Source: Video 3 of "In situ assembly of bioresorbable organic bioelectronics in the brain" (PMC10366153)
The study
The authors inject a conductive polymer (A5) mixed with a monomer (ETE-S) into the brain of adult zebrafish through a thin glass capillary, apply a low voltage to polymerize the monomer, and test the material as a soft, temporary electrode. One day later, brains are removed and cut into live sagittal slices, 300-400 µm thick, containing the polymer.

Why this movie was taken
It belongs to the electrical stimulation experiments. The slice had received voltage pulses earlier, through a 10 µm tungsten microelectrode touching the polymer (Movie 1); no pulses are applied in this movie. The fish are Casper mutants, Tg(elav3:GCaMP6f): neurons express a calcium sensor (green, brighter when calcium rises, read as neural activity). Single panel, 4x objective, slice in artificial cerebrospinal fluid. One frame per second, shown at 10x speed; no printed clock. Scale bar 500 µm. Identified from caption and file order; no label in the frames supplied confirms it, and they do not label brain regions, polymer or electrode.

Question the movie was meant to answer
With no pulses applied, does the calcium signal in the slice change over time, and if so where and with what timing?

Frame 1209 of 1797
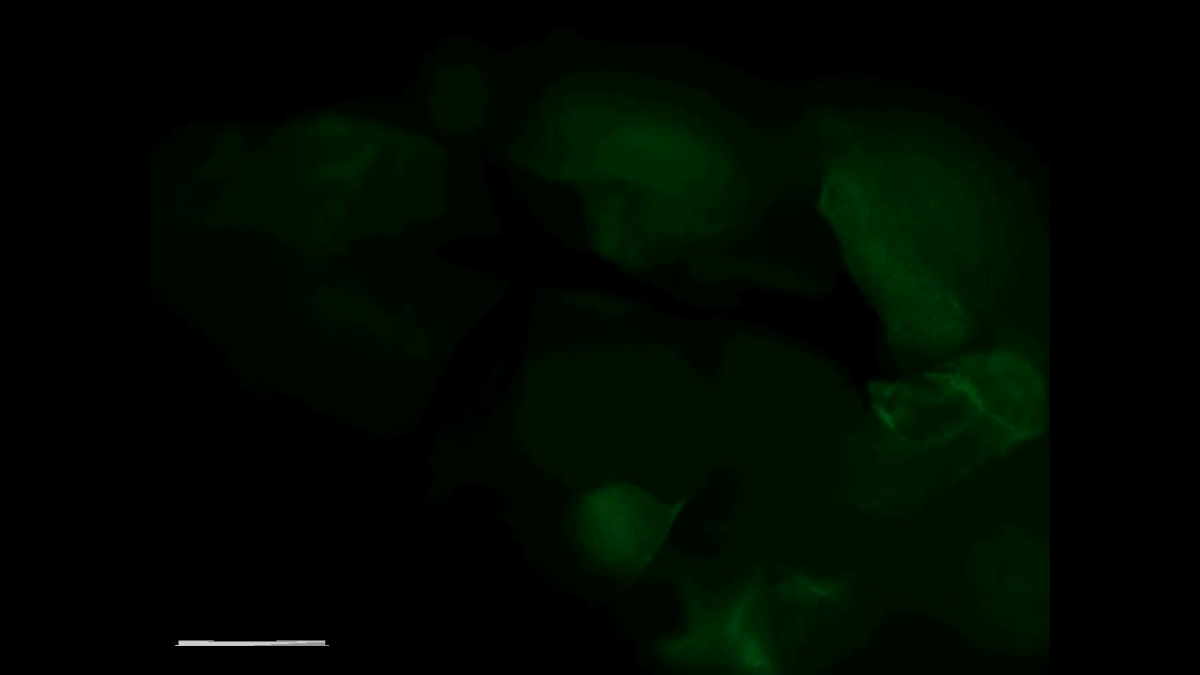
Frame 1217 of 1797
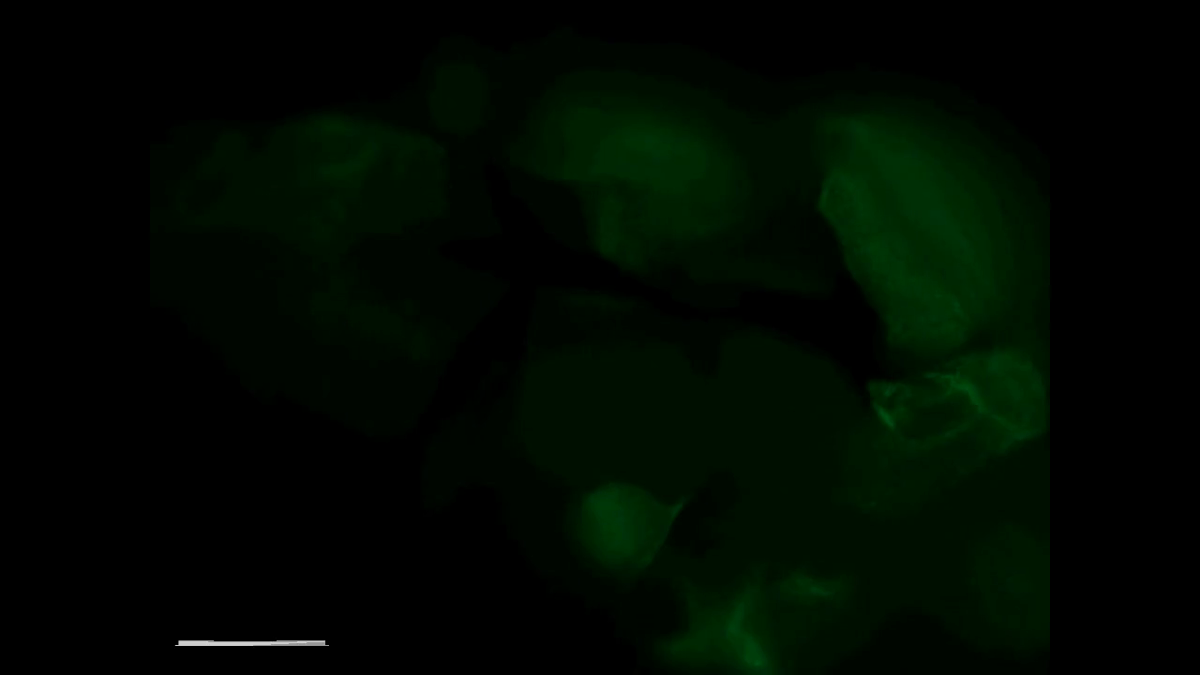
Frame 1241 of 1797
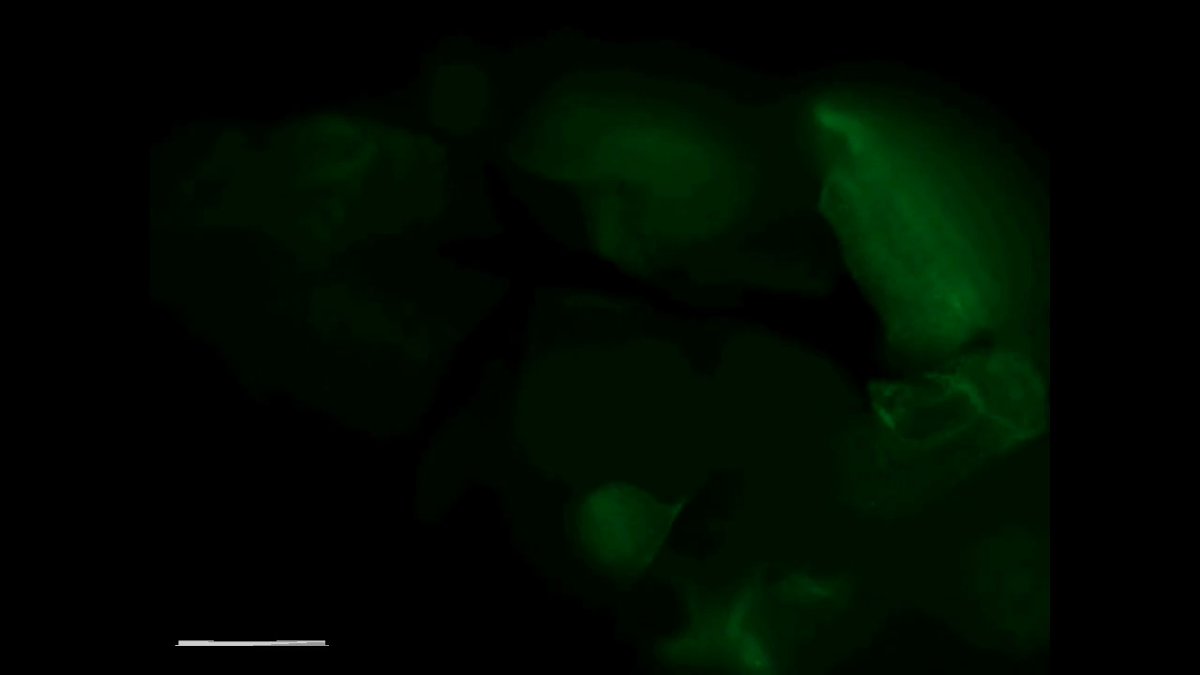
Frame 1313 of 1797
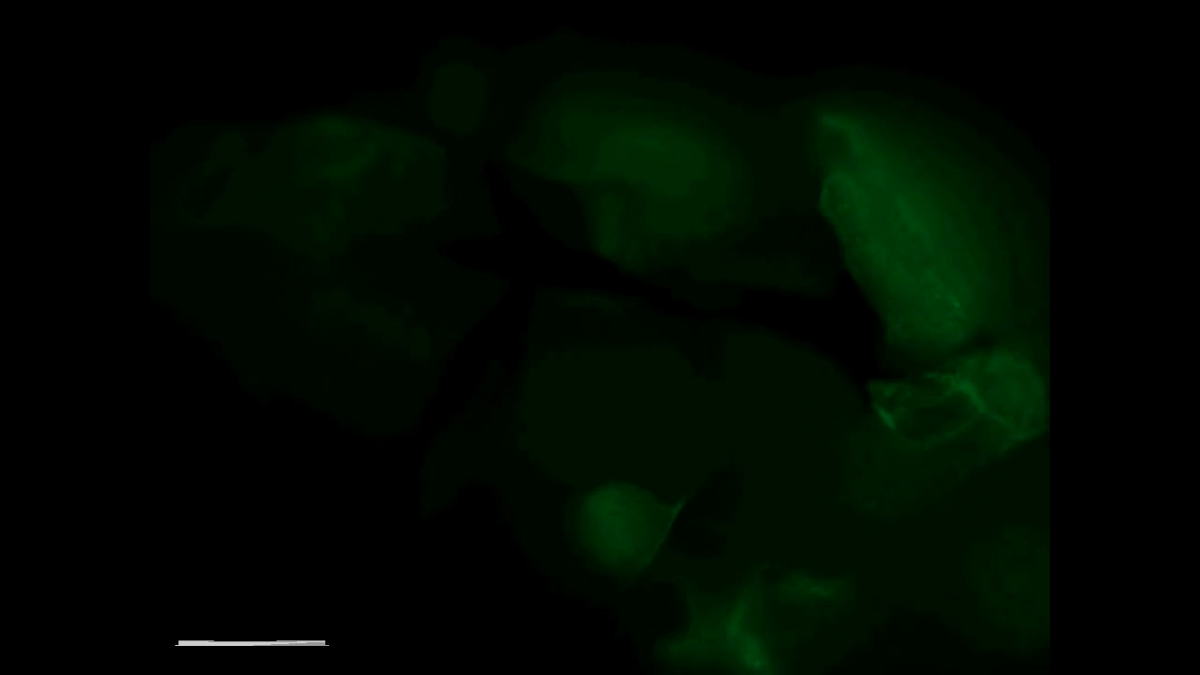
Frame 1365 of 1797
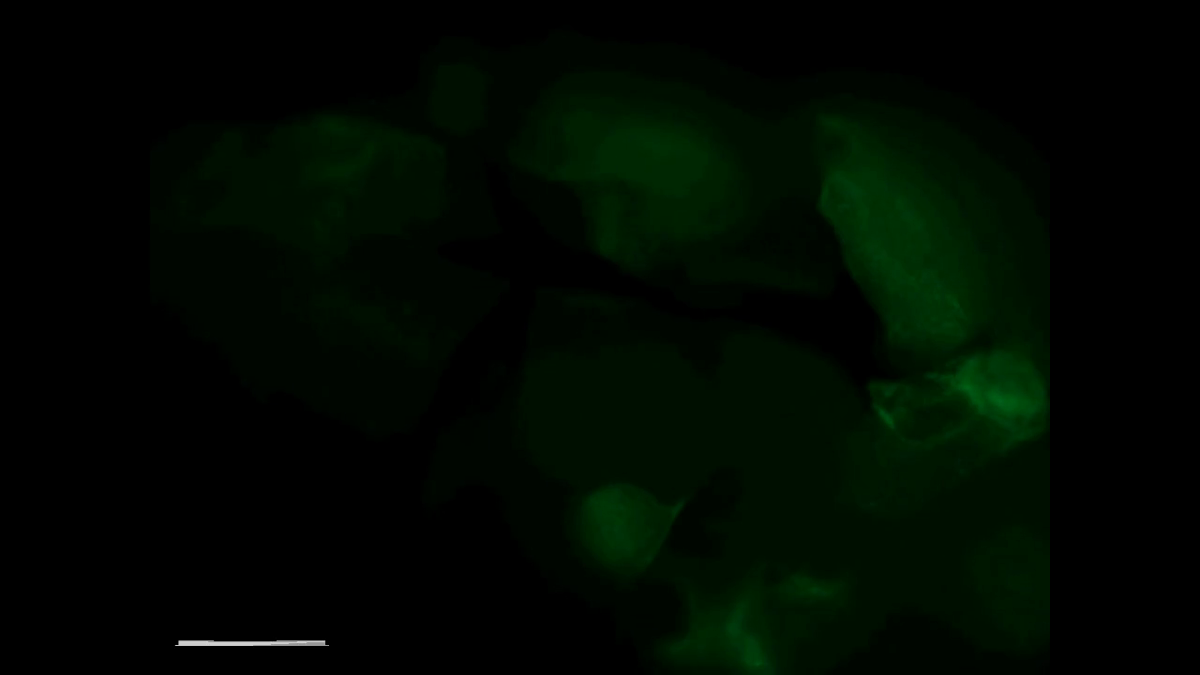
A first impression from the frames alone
One unprompted cerebellar calcium wave starts at the outer surface, moves inward, fades slowly and is followed by weaker local flicker. Seen: at 1209 and 1217 the normally dim outer tissue rises while the inner band is nearly unchanged; by 1227-1241 almost the full width is bright; it is still raised at 1313 and nearly back by 1485. My notes put the inward pace near 50 µm/s (about 3 mm/min), give the same outer-to-inner order for the peaks, and find tectal-end flicker about halved afterwards. Known: spreading depolarization is reported at 1.7-9.2 mm/min (PMC9410770) and can occur in isolated zebrafish brain (PMC12540463). Inference: speed, layer order, slow recovery and later suppression fit a spreading depolarization of cerebellar tissue about seven minutes into a recording with no pulses. If so, it matters for judging implant and stimulation safety. A strong synaptic burst remains possible, and the flicker was already running down before the event.

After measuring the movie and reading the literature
A slow calcium wave in fish midbrain
In one fish brain slice receiving no pulses, one large calcium wave began inside dim tissue that is probably the optic tectum, crossed the neighbouring torus longitudinalis over about six seconds and faded over more than a minute; without electrical recordings it could be either spreading depolarization or slow seizure-like recruitment.

The electrical and drug tests that would name this event cannot be run on a movie. What follows rests on one event in one slice.

A large calcium event does occur without pulses about 400 s into Movie 3, and it travels. It is not in the cerebellum: Fig. 5h labels the diagonal band torus longitudinalis and the middle lobe corpus cerebelli. The dim tissue beside the band is probably optic tectum, to which the torus is attached (inference).

The rise begins inside this outer tissue, not at its surface, and spreads both ways. It reaches the inner part of the torus about six seconds later. A synthetic event rising everywhere at once shows almost no lag, so the order is real. Control tissues stay flat and drift is small. Whole-path speed is 56-90 µm/s depending on threshold, faster in outer tissue; scattered light makes these values approximate.

Is it a spreading depolarization? Speed fits the cited range, but so do 8 of 9 electrically evoked events in the other movies, so speed decides nothing. Duration points the other way from my preferred reading: in the torus the wave lasts 27-40 s, against 11-18 s in all nine evoked measurements and 8-9 s in all four early rhythmic cycles. Later flicker is mixed. It falls beyond its trend at the top of the band (25 of 27 blocks), not in the rest of the band, and not in the outer tissue (81 of 164), where signal is very dim.

I lean narrowly to slow seizure-like recruitment (about 50%) over spreading depolarization (about 40%). The lean rests on earlier rhythmic bursting, the lack of general suppression, and a rise at the band's lower end smaller than its earlier swings. Against it, seizures in larval zebrafish are described as spreading rapidly, and spreading depolarization can be triggered in the isolated zebrafish tectum. Brightening of all sampled tissue at 12-14 s, seen in no other movie opened, leaves a lamp or bath change possible.

The paper and the movie description call this activity smaller, less intense and stochastic. That misses an event covering 0.43 mm2 with a clear order. Movie 1 shows the outer tissue as black, so earlier recruitment there cannot be tested.

Seen: a real, unreported, ordered wave. Untested: its cause, its mechanism, and any link to stimulation or implant.

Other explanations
1. Spreading depolarization (SD) of tectum and torus, about 40%. FOR: whole-path speed 3.3-5.4 mm/min inside the cited range; near-radial spread; in the torus it outlasts 9 of 9 evoked measurements and 4 of 4 rhythmic cycles; flicker drops at the top of the band in 25 of 27 blocks; SD is inducible in isolated zebrafish tectum. AGAINST: evoked events share the speed; in outer tissue speed is at or above the range limit at 147-159 µm/s (8.8-9.5 mm/min); no flicker drop in outer tissue (81 of 164 blocks), although at ~8 grey levels this test is insensitive; no drop beyond trend in the rest of the band; at the band's lower end the wave (1.00) is smaller than earlier rhythmic swings (1.29 over trough); recovery took 65-90 s. Evoked events could themselves be SD; not excluded.

2. Chemical or bath change, about 7%. FOR: all tissue regions sampled step brighter at 12-14 s in this movie only (1 of 4), and activity follows; PTZ was added to the Fig. 5 slice at some point. AGAINST: caption says spontaneous; Fig. S4 at 20 and 90 s does not match; the wave is ~390 s later. A lamp step would also explain the brightening.

3. Optical or processing artefact, about 3%. AGAINST: control tissues flat, small drift, synthetic simultaneous control without lag. Out-of-focus light makes speeds approximate.

4. The later flare of the round lobe (habenula? inferred) as the same wave: unlikely. It has its own origin and 14 µm/s pace, and an earlier rise at ~90 s came without a wave.

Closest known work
Nearest known: PMC12540463 (opened), SD in isolated zebrafish optic tectum. Same: species, ex vivo brain, probable structure. Differs: KCl-triggered, DC recording, no calcium imaging, propagation not examined. It cites in vivo zebrafish SD work (Terai 2021), not found by search and not read. What is left as new: an unprompted, spatially ordered calcium wave across probable tectum and torus, in one slice; not that it is SD.
PMC10366153 (source, opened): same movie; reports spontaneous activity and torus excitation, not this wave.
PMC9410770 (opened): slice model and 1.7-9.2 mm/min range. Same: speed scale. Differs: simulation.
PMC6424556 (opened): PTZ seizures in larval zebrafish with GCaMP6f. Same: large, long ictal calcium events. Differs: larvae, in vivo, drug-induced, and propagation described as rapid.
PMC7082427 (opened): torus-tectum anatomy. Same: the two tissues. Differs: no activity.
PMC7886788, PMC8788132, PMC5465210 (abstracts only): torus input to tectum; larval seizure imaging. Abstracts mention no such wave.

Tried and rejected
Cerebellar identity: rejected by Fig. 5h labels. Start at the outer surface: rejected by onset maps. Simultaneous rise mistaken for a wave: rejected by synthetic control. Drift or lamp artefact at 400 s: rejected. Three seconds per kept image: rejected. My own earlier claim that kinetics match other events: withdrawn, because duration in the torus differs. General suppression after the wave: not supported outside the band's top end. Movie 3 being the Fig. S4 PTZ sequence: does not match, but the step at 12-14 s is unexplained. Event size across movies: not compared, because display scaling differs. A check's rhythmic-torus speed: not relied on (r 0.35).

